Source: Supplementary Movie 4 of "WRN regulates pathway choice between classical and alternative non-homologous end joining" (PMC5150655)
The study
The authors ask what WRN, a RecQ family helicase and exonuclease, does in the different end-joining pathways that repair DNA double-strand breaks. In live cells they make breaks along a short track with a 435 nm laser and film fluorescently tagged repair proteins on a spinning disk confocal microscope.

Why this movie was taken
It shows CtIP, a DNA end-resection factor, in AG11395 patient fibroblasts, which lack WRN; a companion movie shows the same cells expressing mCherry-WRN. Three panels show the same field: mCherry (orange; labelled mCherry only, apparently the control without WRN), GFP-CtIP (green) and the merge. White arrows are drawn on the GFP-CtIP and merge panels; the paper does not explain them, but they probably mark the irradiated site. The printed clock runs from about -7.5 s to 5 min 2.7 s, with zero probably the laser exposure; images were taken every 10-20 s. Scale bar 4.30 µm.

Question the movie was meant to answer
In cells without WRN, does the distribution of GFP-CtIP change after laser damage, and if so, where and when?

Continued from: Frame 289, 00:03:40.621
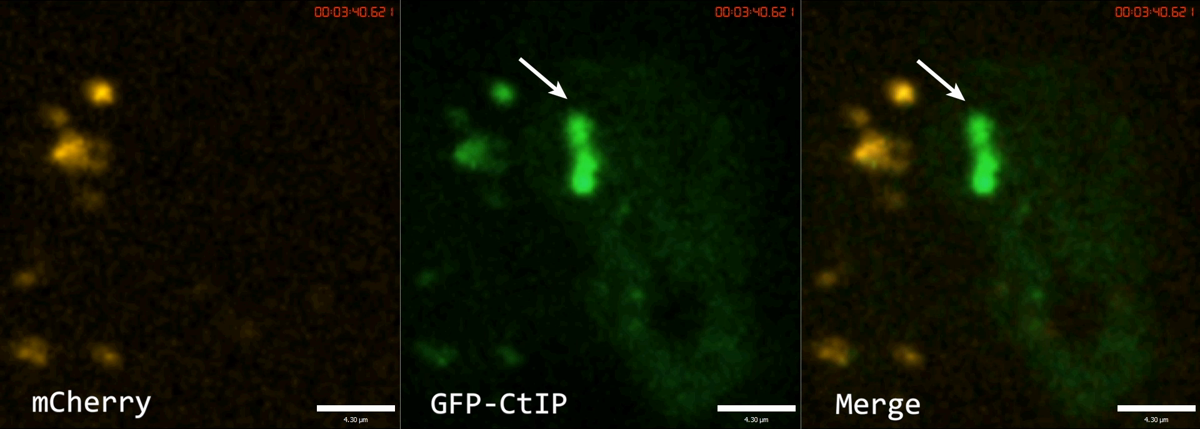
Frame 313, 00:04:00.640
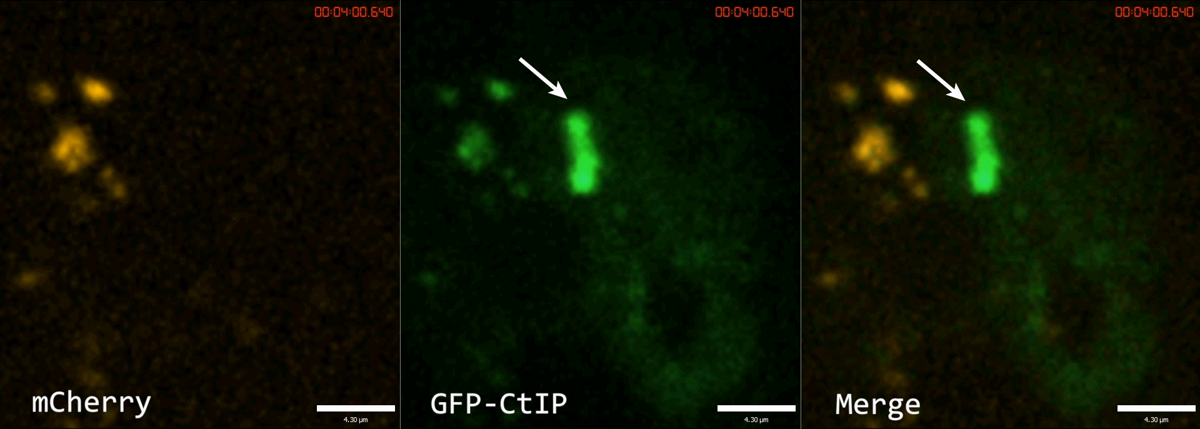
CtIP continues to accumulate on the damaged chromatin without WRN at four minutes, with a small further gain and no release. The GFP-CtIP band keeps its length and its clipped peak, but its total rises by at least 5% over 20 s, and the narrow waist between its outer clump and inner block has partly filled in. Late loading at sparser sites could do this. A focus shift may add to it, because the small spots beside the probable nucleolus blur away over the same 20 s.

The same shift may help explain why two cytoplasmic bodies nearly vanish from both channels while the upper cluster rearranges, although lysosome movement probably contributes. The remaining nucleoplasm stays faint, so the mobile pool shows no rise that would suggest CtIP returning from the track. The mCherry control still has no band.

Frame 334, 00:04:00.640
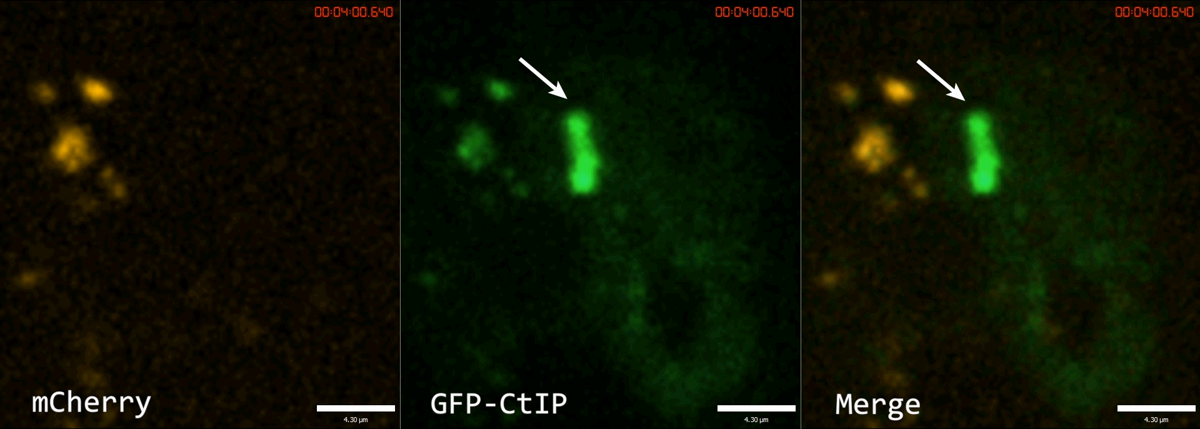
GFP-CtIP has done nothing new here, because the clock still reads 240.6 s and the movie is holding the same time point. The continuous band on the damaged chromatin, the faint remaining nucleoplasm, the rim around the probable nucleolus and the cytoplasmic bodies all keep their shapes and positions, and the mCherry control still has no band.

The hold therefore adds no evidence that CtIP binding without WRN has come into balance; at the last real step, from 221 to 241 s, the band was still gaining slightly, though imaging bleaching, focus and the clipped inner end blur the size of that gain. The remaining minute of the movie has to show whether the waist loses the signal it gained, which would point to focus rather than late loading, and whether the band keeps growing against the fading pool or begins to lose CtIP.

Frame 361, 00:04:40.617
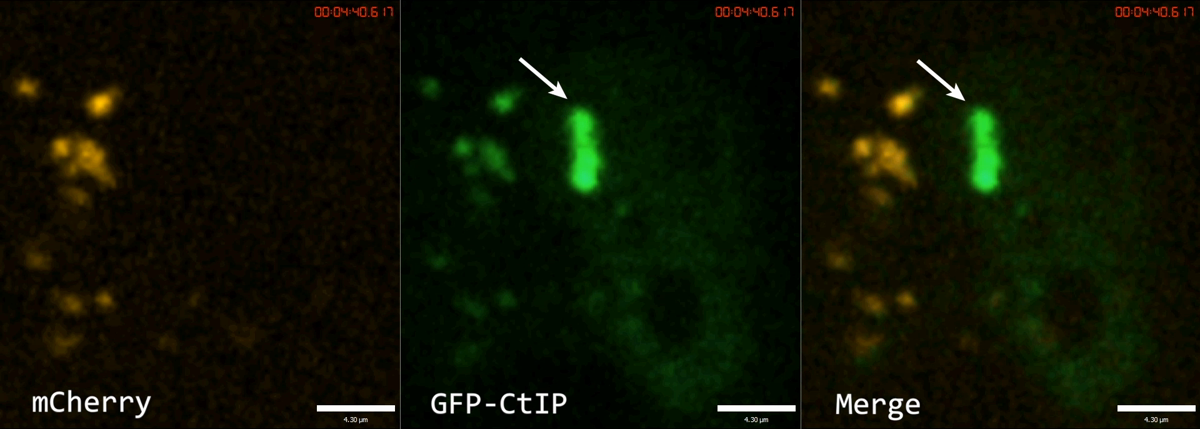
CtIP still gathers on the damaged chromatin without WRN at 281 s. The GFP-CtIP band keeps its length, its outer half strengthens further, and the unclipped part of the inner end's signal also rises, so the band as a whole gains roughly another tenth since 241 s. The nucleoplasm and the rim around the probable nucleolus fade over the same 40 s. A growing band beside a fading pool argues against net release, although individual molecules may leave and be replaced.

A shallow waist between the outer clump and inner block is easier to see at 261 s and remains at 281 s. The waist itself has not lost the signal it gained; the clumps on either side have grown. That fits continued late loading at the sparser stretch on a fixed pattern of breaks or chromatin density, with focus affecting how clearly it shows. Cytoplasmic bodies reappear and rearrange in both channels, as moving lysosomes or refocusing would produce. The spot beyond the inner end sharpens, but it predates the laser exposure and is not new recruitment. The mCherry control still has no band.

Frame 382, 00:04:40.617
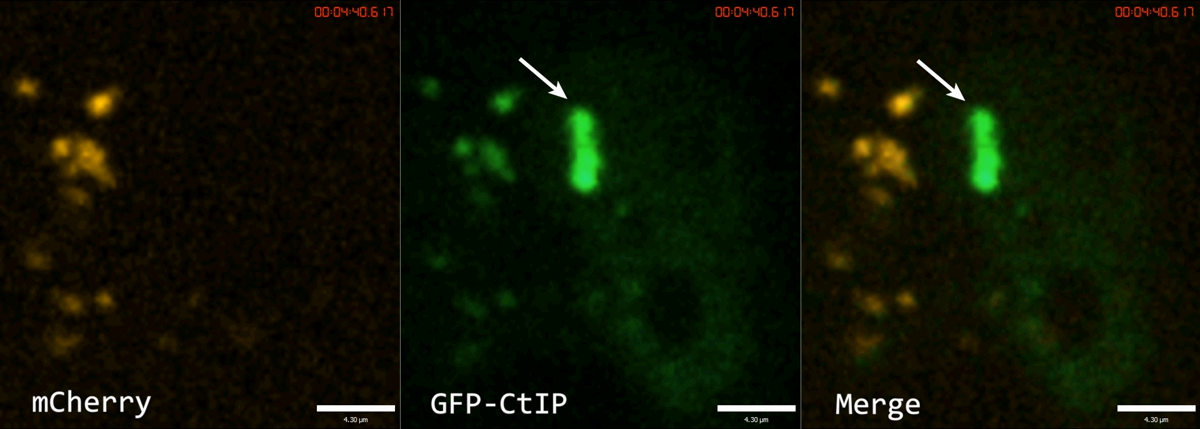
GFP-CtIP has done nothing new here, because the clock still reads 280.6 s and the movie is holding the same time point. The band on the damaged chromatin, with its shallow waist between outer clump and inner block, is unchanged, as are the faint spot beyond its inner end, the dim rim around the probable nucleolus and the cytoplasmic bodies. The mCherry control still has no band.

The repeat therefore adds nothing to the case for CtIP retention without WRN, which rests on the band continuing to gain while the nucleoplasm faded between about 181 and 281 s. Even that shows only that the total on the track grows; whether individual CtIP molecules stay bound or keep exchanging with the small remaining pool would need a test such as bleaching the band and watching it refill. Only about 20 s of recording remain to reveal any late release.

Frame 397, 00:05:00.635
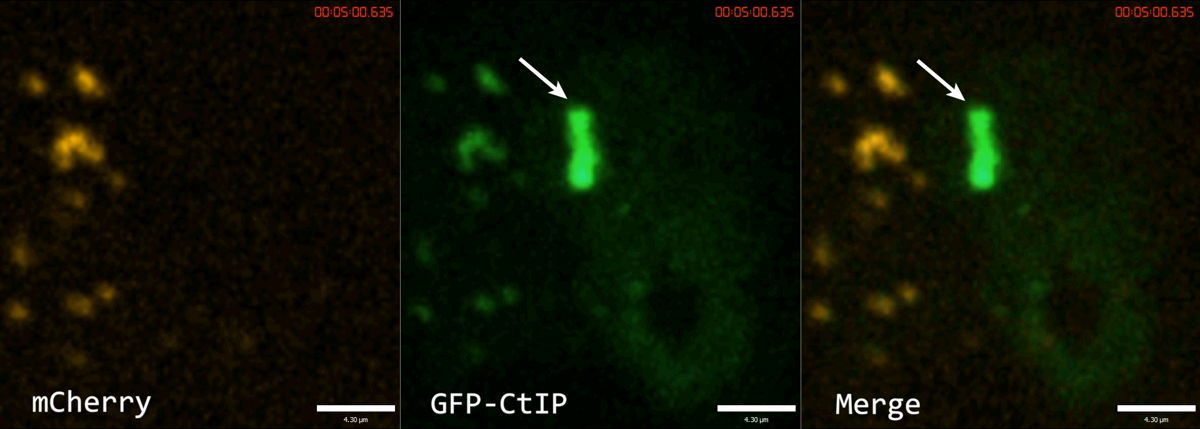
CtIP is still held on the damaged chromatin five minutes after the presumed exposure, and this cell shows no late release without WRN. The GFP-CtIP band keeps its length, with its inner end still strongest, and gains a few per cent more over 20 s. The waist is smoother because its signal has risen again; the void of the probable nucleolus looks crisper over the same 20 s, so focus may contribute. The older spot beyond the inner end persists without growing. The cytoplasmic bodies rearrange in both channels, as moving lysosomes would, while the mCherry control still has no band.

Across the movie, CtIP went from diffuse to modestly enriched by about 21 s, gained fastest until about 141 s, then kept gaining more slowly to five minutes while the nucleoplasm faded. The band ends at least a quarter stronger than at 181 s, with no clear plateau; the display ceiling hides this at its brightest end. WRN is therefore not required for CtIP to gather at laser damage. Whether WRN normally limits this gathering needs the companion movie, and whether the retained CtIP drives resection needs a direct readout of single-stranded DNA.

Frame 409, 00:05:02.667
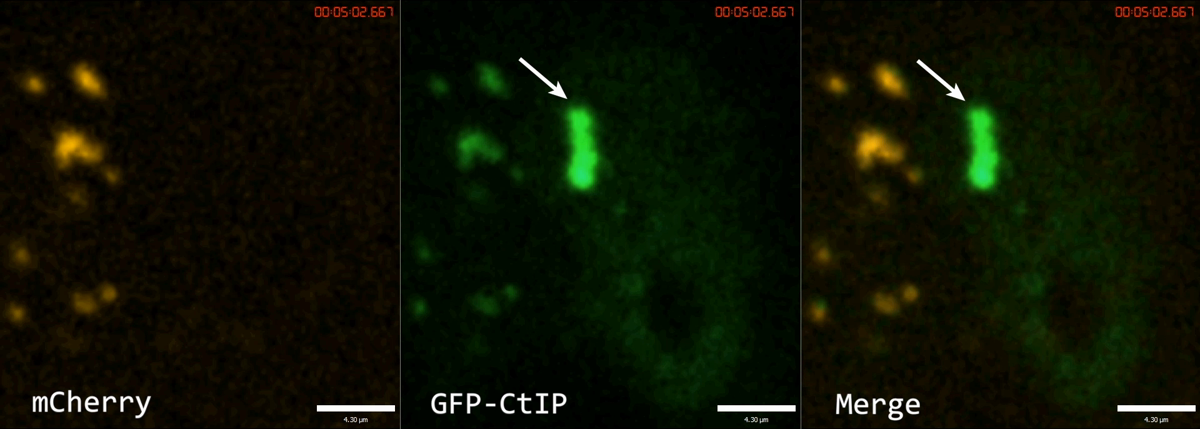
CtIP is still held on the damaged chromatin at the end of the recording, and only two seconds have passed, too little for net loading or release to show at the pace seen so far. The GFP-CtIP band keeps its length and strength to within a few per cent, while its beaded outline is slightly more evident.

Over the same two seconds the older spot beyond its inner end weakens slightly and the probable nucleolus loses its crisp edge. Changes this quick most likely come from focus or noise, so differences of this size between neighbouring time points carry little meaning; the band's rise over the preceding two minutes is about ten times larger. The largest cytoplasmic cluster alters slightly, from focus or lysosome movement, and the mCherry control still has no band.

The conclusion for this one cell is that CtIP gathers at laser damage without WRN and is still there, without net release, at five minutes.

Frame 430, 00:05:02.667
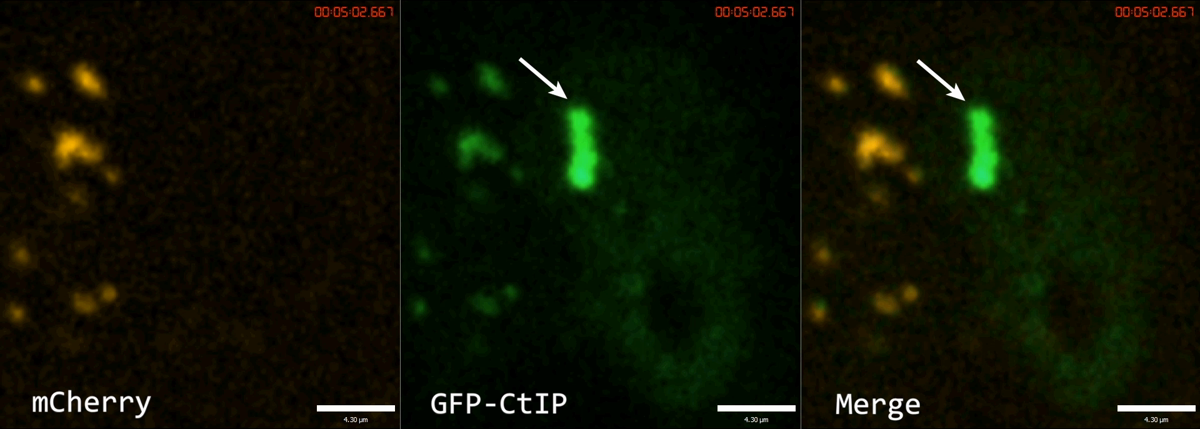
GFP-CtIP has done nothing new here, because the clock still reads 302.7 s and the movie is holding its last time point. The beaded band on the damaged chromatin, strongest at its inner end, the faint nucleoplasm around the probable nucleolus and the cytoplasmic bodies are all unchanged, and the mCherry control still has no band.

The hold adds no time to the five minutes over which CtIP was seen to gather and stay without WRN, so it cannot show whether CtIP is later released as repair proceeds. In other human cells, resection and homologous recombination run over tens of minutes to hours, so this recording probably covers only the loading of CtIP and the start of its retention. How WRN alters that loading, and which end-joining pathway these breaks finally enter, remain questions for the companion movie and for direct repair assays.

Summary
A double-strand break can be joined after Ku protects its ends, or its ends can be cut back by the MRE11 complex with CtIP, which opens the way to homologous recombination or alternative end joining. In this fibroblast without WRN, CtIP began diffuse in the nucleus and sparse in a probable nucleolus (-7.5 s). At the presumed laser exposure (0 s) the nucleoplasm dimmed, most in the half near the arrow, probably by bleaching, with no CtIP gathering yet. By about 21 s that half had regained roughly half its loss, and CtIP was modestly enriched inside the arrowed edge; it formed a faint band, roughly 5 µm long, by 41 s. The band gained fastest until about 141 s, then more slowly to about 300 s, while the nucleoplasm faded. Its inner end is clipped by the display from about 121 s, which makes the late phase look flat. It did not visibly spread, so CtIP was probably retained on damaged chromatin by MRE11-complex proteins or DNA ends. The movie reports CtIP location; it does not show resection, its molecular partners or the pathway finally used.

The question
Yes. Without WRN, GFP-CtIP shifts from a diffuse nuclear pool to a narrow band at the presumed laser site. Enrichment starts by about 21 s, is evident at 41-61 s, grows strongly through 141 s, and gains at least another quarter between 181 and 301 s, without a clear plateau or release by 302.7 s. The frames at -7.5 s, 60.6 s, 140.6 s and 302.7 s show this, and the mCherry panel never shows a matching band. The movie answers clearly for this cell. It answers only partly for the wider issue. In the companion movie, a cell expressing mCherry-WRN also gathers GFP-CtIP, but the band stays weaker relative to its nucleoplasm; expression and display differ, and each movie shows one cell. Later papers credit WRN with limiting MRE11 and CtIP recruitment, especially in G1 cells (PMC7947261, PMC8590104), which would fit.

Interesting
1. CtIP loads unevenly: from 61 s there are recurring clumps, and from 81 s the inner end clearly leads. Break density or chromatin compaction could set this pattern. I am moderately confident of the pattern, less of its cause. Imaging γH2AX, a DNA label and CtIP together in three dimensions would test it.

2. The bleached half refills only partly: it regains about half its loss within 21 s and then stops, staying dimmer than the rim around the probable nucleolus for at least the next two and a half minutes. A mobile CtIP pool may exchange quickly while the rest is slow-moving, lost to bleaching or captured by the track. I am fairly confident of the partial refilling, not of its cause. Photobleaching recovery in undamaged nuclei, with total nuclear signal measured in z-stacks, would separate these.

3. The band keeps growing while the surrounding pool fades. CtIP may be bound stably, or released molecules may rebind locally as new sites appear. I am confident of the growth but not of the mechanism. Bleaching part of the band and following its recovery, with and without MRE11 or ATM inhibitors, would distinguish them.

